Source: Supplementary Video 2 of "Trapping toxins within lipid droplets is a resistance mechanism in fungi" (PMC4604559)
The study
The authors ask whether lipid droplets affect how fungi respond to hypocrellin A (HA), a fat-soluble, naturally fluorescent fungal compound that produces reactive oxygen species when lit. They use the yeast Candida albicans, among other fungi.

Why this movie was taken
It is one of two time-lapse movies comparing cells grown overnight in ordinary YPD medium (small lipid droplets) with cells grown in YPD plus oleate (large lipid droplets). The file is not labelled with its medium; YPD is more likely, but this is unsure. Wild-type C. albicans SC5314 cells were incubated with HA (2 µg/ml) for 2 min in YPD containing SYTOX (5 µM), then lit at maximum intensity on a confocal microscope and imaged by hand every 1 or 2 min. Red should be HA's own fluorescence; green should be SYTOX, a dye used to report cell death. Lipid droplets have no separate stain here. Single panel; printed clock 0 to 8 min, 9 frames; no scale bar.

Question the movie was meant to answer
How do the red and green signals in a HA-treated cell behave over time under light, and does the cell survive?

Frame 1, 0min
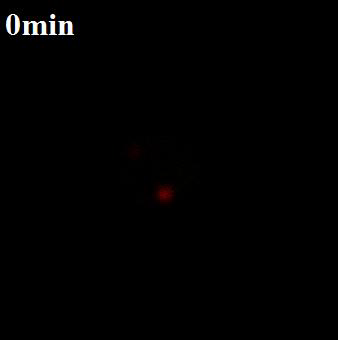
Candida albicans stores neutral lipid, mainly triacylglycerol and sterol esters, in droplets made of an oily core under a phospholipid monolayer, while its plasma membrane keeps charged molecules such as SYTOX out. Hypocrellin A (HA) is fat-soluble, so it can cross that membrane and should partition into any lipid-rich site. When lit, it passes energy or electrons to oxygen, producing singlet oxygen and other reactive species that peroxidise nearby lipids and damage proteins. A droplet might therefore hold HA away from vulnerable membranes, but only as long as the HA stays there. The movie tests this by following where HA sits under strong light and whether SYTOX, which brightens on binding nucleic acid, gets in once the membrane fails.

At the start, HA is already concentrated in two compact spots, one clearly stronger than the other, with almost none detectable elsewhere. Such focal loading after about two minutes fits uptake into lipid droplets, though without a droplet stain this is an inference, and no cell outline shows whether both spots belong to one cell. There is no clear SYTOX signal, so the plasma membrane is probably still intact and the cell alive at this point.

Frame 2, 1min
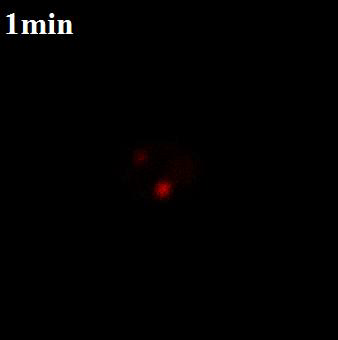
The cell is probably still taking up HA, and most of it keeps collecting at the same two sites. Both spots brighten over this minute, although strong light should bleach HA, so supply to these sites seems to outpace loss. HA also generally fluoresces more in an oily setting than when aggregated in water, so transfer into lipid could add to the rise, as could a small change of focus.

A very faint HA haze now spreads beside and between the spots within a roughly rounded area. This suggests one cell body holding both spots, which was unclear at 0 min, with a little HA probably in internal membranes or cytoplasm. The spots have moved closer together, so this is not simple drift of the whole cell; droplets may be moving inside it, or the cell may have turned. SYTOX remains undetectable, so the plasma membrane still appears to exclude it after one minute.

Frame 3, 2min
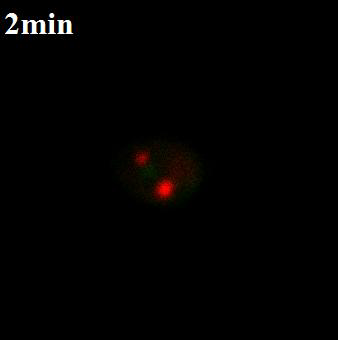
The cell's plasma membrane has probably begun to leak: a faint SYTOX signal appears for the first time and already fills the whole cell body, a little stronger on the hazy side and strongest in a compact patch between the two HA sites. SYTOX needs nucleic acid to brighten, so dye reaching cytoplasmic RNA and nuclear DNA would fit this pattern, probably through membrane lipids peroxidised by HA's reactive oxygen. The brightest HA sites are not the brightest in SYTOX, so HA light spilling into the SYTOX channel is a poor explanation. The signal is too weak to call death, and autofluorescence, for example from oxidised flavins, could add to the diffuse part.

HA is still accumulating at both presumed droplets, which brighten further and barely move, so they have not visibly released their load. HA also rises in the surrounding haze, most on the side of the cell beside the stronger spot, suggesting that growing amounts reach membranes or cytoplasm outside the droplets. The haze now fills a rounded area enclosing both spots, strengthening the single-cell reading. Because everything brightened together, better focus may contribute.

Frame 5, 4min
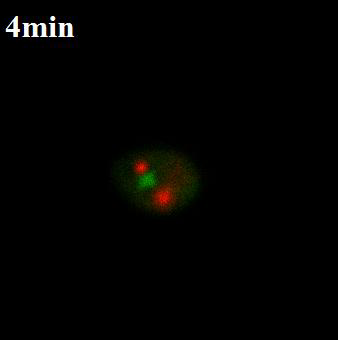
The cell's plasma membrane now appears to be failing: SYTOX is already clear at 3 min and by 4 min has brightened more than fourfold in the patch between the two HA sites and about threefold through the cell body. A compact bright site within a dim whole-cell signal fits dye bound to nuclear DNA, with cytoplasmic RNA giving the rest, although no nuclear marker confirms this. Growth of the signal in the same place makes a real leak more likely than at 2 min, while oxidised flavins could still add to the diffuse part. The cell is probably dying, though SYTOX entry reports permeability rather than death itself.

The two presumed droplets now behave differently. The weaker one gains HA signal throughout. The stronger one is nearly unchanged at 3 min, then at 4 min its peak falls by about a quarter while it broadens toward the hazy side and keeps most of its total signal. The haze has meanwhile risen by roughly a quarter to a third, so HA may be spreading from this droplet into nearby membranes; a shift of this droplet in depth would look similar, but bleaching alone would not broaden it. This change follows the first SYTOX entry. Both sites shifted together with the cell, so neither clearly moved within it.

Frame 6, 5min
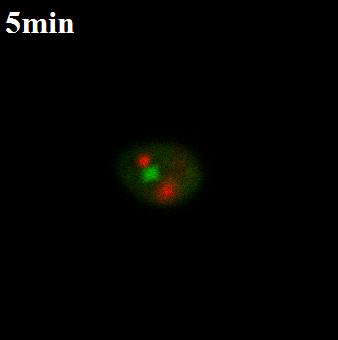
The cell's permeability barrier is still failing: SYTOX rises by about a third at the presumed nucleus, whose edge is now better defined, and by about a quarter through the cell body, so both compartments are filling nearly in step. Continued dye binding to DNA and RNA would produce this pattern, and its steady build-up at one site makes autofluorescence a poor explanation for the compact signal. The cell is increasingly likely to be dying, although permeability alone still does not prove it.

The larger presumed droplet keeps losing HA signal and now has a small bright core in a wide, diffuse halo, while the smaller one stays compact and holds its signal. Peroxidation may be breaking down the larger droplet's surface and letting HA spread, although the more distant haze stays level and shows no matching gain. Ordinary bleaching is a weak explanation, because the smaller droplet and the haze keep their HA under the same light. General defocus is unlikely while the nucleus sharpens, but this droplet alone could have left the focal plane. All three structures shifted together, so the cell moved as a unit.

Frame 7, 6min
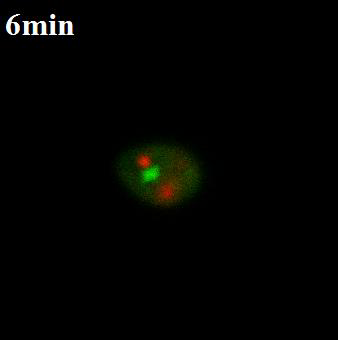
The cell is still losing its barrier to SYTOX: the presumed nucleus brightens clearly again while keeping its size and place, and the much weaker signal through the cell body rises by a similar fraction, about a fifth. Dye is probably still entering and binding DNA that is not yet saturated, with cytoplasmic RNA likely giving the weaker signal. A minute without recovery makes survival less likely. The cell keeps its outline, so it has not visibly burst or shrunk, probably because the rigid wall holds its shape after the membrane leaks.

The larger presumed droplet's HA core loses about another fifth of its peak, while the smaller one keeps its full signal. Because the cell barely moved, a whole-cell shift is a poor explanation, and bleaching shared by both sites fits badly. The distant haze gains only a little, part of which may be SYTOX light reaching the HA channel, so release into the cell is not shown. Loss confined to this droplet, by local photodestruction or escape of HA, and a small move of this droplet out of the focal plane all remain possible.

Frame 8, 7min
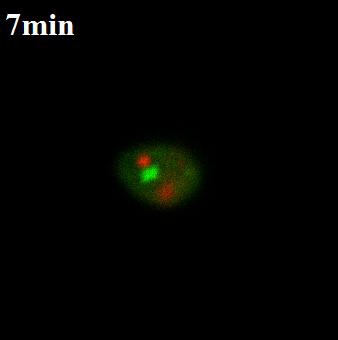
The cell stays permeable, and SYTOX still rises in both compartments, by about a tenth at the presumed nucleus and slightly more, about a sixth, through the cell body. The nuclear rise is slowing, so DNA sites may be nearing saturation while dye still reaches cytoplasmic RNA, although the nuclear signal is also close to the display limit. With about five minutes of SYTOX signal and no sign of the barrier resealing, the cell is very probably dead or dying.

The larger presumed droplet has lost its distinct bright core, leaving a broader, dim, irregular HA patch, while the smaller one remains compact and holds nearly all its signal. The nucleus and smaller droplet look a little softer, so a slight focus change may contribute. HA haze elsewhere is about level, and the cell's overall HA signal has hardly changed over the minute, so there is no sign of a large loss of HA from the cell. The larger droplet's fading core could reflect local spreading, local destruction or movement in depth; a single focal plane cannot separate these.

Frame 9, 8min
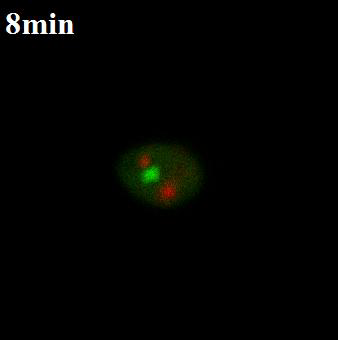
The cell remains stained by SYTOX and is very probably dead, but its SYTOX signal falls for the first time: the presumed nucleus dims by about an eighth and the cell body by about a quarter. The HA haze dims by about the same quarter, so a cause shared by both dyes, most simply a focus or collection change, fits better than loss of SYTOX alone, although bleaching could add to it. It is not evidence of repair, because a resealed membrane would not quickly remove dye already bound to DNA and RNA. Whether dye is still entering cannot be read from this minute.

The smaller presumed droplet loses about two fifths of its HA signal at once, after holding steady, while the larger one regains a compact core. That core is narrower rather than richer: its peak rises by about a fifth, but the HA summed over the larger site does not increase, so renewed uptake is not shown. Sharpening at one site with abrupt dimming at the other fits a tilt of the cell or droplet movement in depth, which probably also contributed to the larger droplet's earlier fading. HA therefore still sits mainly at these two sites after the barrier has failed, and the movie does not establish that droplet rupture caused the death.

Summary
Hypocrellin A (HA) is a fat-soluble photosensitiser: it partitions into lipid and, when lit, makes reactive oxygen that can peroxidise membranes. Lipid droplets could sequester it or serve as a source of damage. In this *Candida* cell, HA was already concentrated at two presumed droplets at 0 min. The cell's total HA signal rose about sixfold by 3 min and then stayed nearly level to 7 min, with a weak haze outside the droplets from 1 min. Plasma-membrane failure probably began between 1 and 2 min, when faint SYTOX first filled the cell. SYTOX then rose steadily to 7 min at a compact site, probably the nucleus, and about fourfold more weakly through the cell body, probably by binding RNA. The larger droplet's HA core broadened and dimmed only from 4 min, after SYTOX entry, while the smaller one held its signal to 7 min. At 8 min both dyes dimmed together, the smaller droplet most, and the larger droplet's core sharpened without gaining HA overall, so movement in depth probably contributed. The cell kept its outline, as expected if the wall stayed intact. HA stayed mainly at the same two sites after the barrier failed.

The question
The movie answers partly. HA signal is focal from the start, peaks at 2 to 3 min at the larger site, is steady from 4 to 7 min at the smaller one, and remains at both at 8 min. SYTOX is absent at 0 and 1 min, faint but cell-wide at 2 min, clear by 3 min, highest at 7 min and still strong at 8 min. The cell therefore lost its permeability barrier and very probably did not survive, though regrowth was not tested. In other work, light plus HA damaged *C. albicans* membrane integrity and reduced survival (PMC6691099), but this movie has no HA-free or unlit control. In the study's companion movie, two cells carry wider HA bodies (about 19 to 25 pixels against 10 to 16 here, in cells of broadly similar imaged size) with almost no haze before dye entry. There SYTOX appears only at about 16 to 18 min in one cell and is clear in the other only at 40 min. That fits large droplets delaying damage, and this movie being the ordinary-medium one, but neither file names its medium, exposure may differ, and there are only three cells.

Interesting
First, HA haze outside the droplets appeared here at 1 min, a minute before SYTOX, whereas the companion cells had almost no haze and leaked much later. HA outside droplets may be the fraction that damages membranes. Confidence is low to moderate, since settings may differ. Measuring haze and time to SYTOX in many cells at fixed exposure, with and without large droplets, would test it.

Second, the smaller droplet stayed beside the presumed nucleus throughout, and one companion cell's HA body also lay against its bright SYTOX site. In starved budding yeast, droplets form at the ER around the nucleus (PMC4988446), so such a droplet could deliver oxidants close to DNA. Proximity in this plane is fairly certain; contact is not. Droplet and nuclear-envelope markers in 3D, plus a DNA-damage reporter, would test it.

Third, the haze persisted on the side of the cell beside the larger droplet, with a faint third HA focus inside it at 4 to 7 min. SYTOX was also relatively strong there, so a dye-poor vacuole interior is unlikely; ER, other membranes or small droplets are better guesses. Confidence is moderate for the asymmetry, low for its identity. ER, vacuole-membrane and droplet markers would identify it.

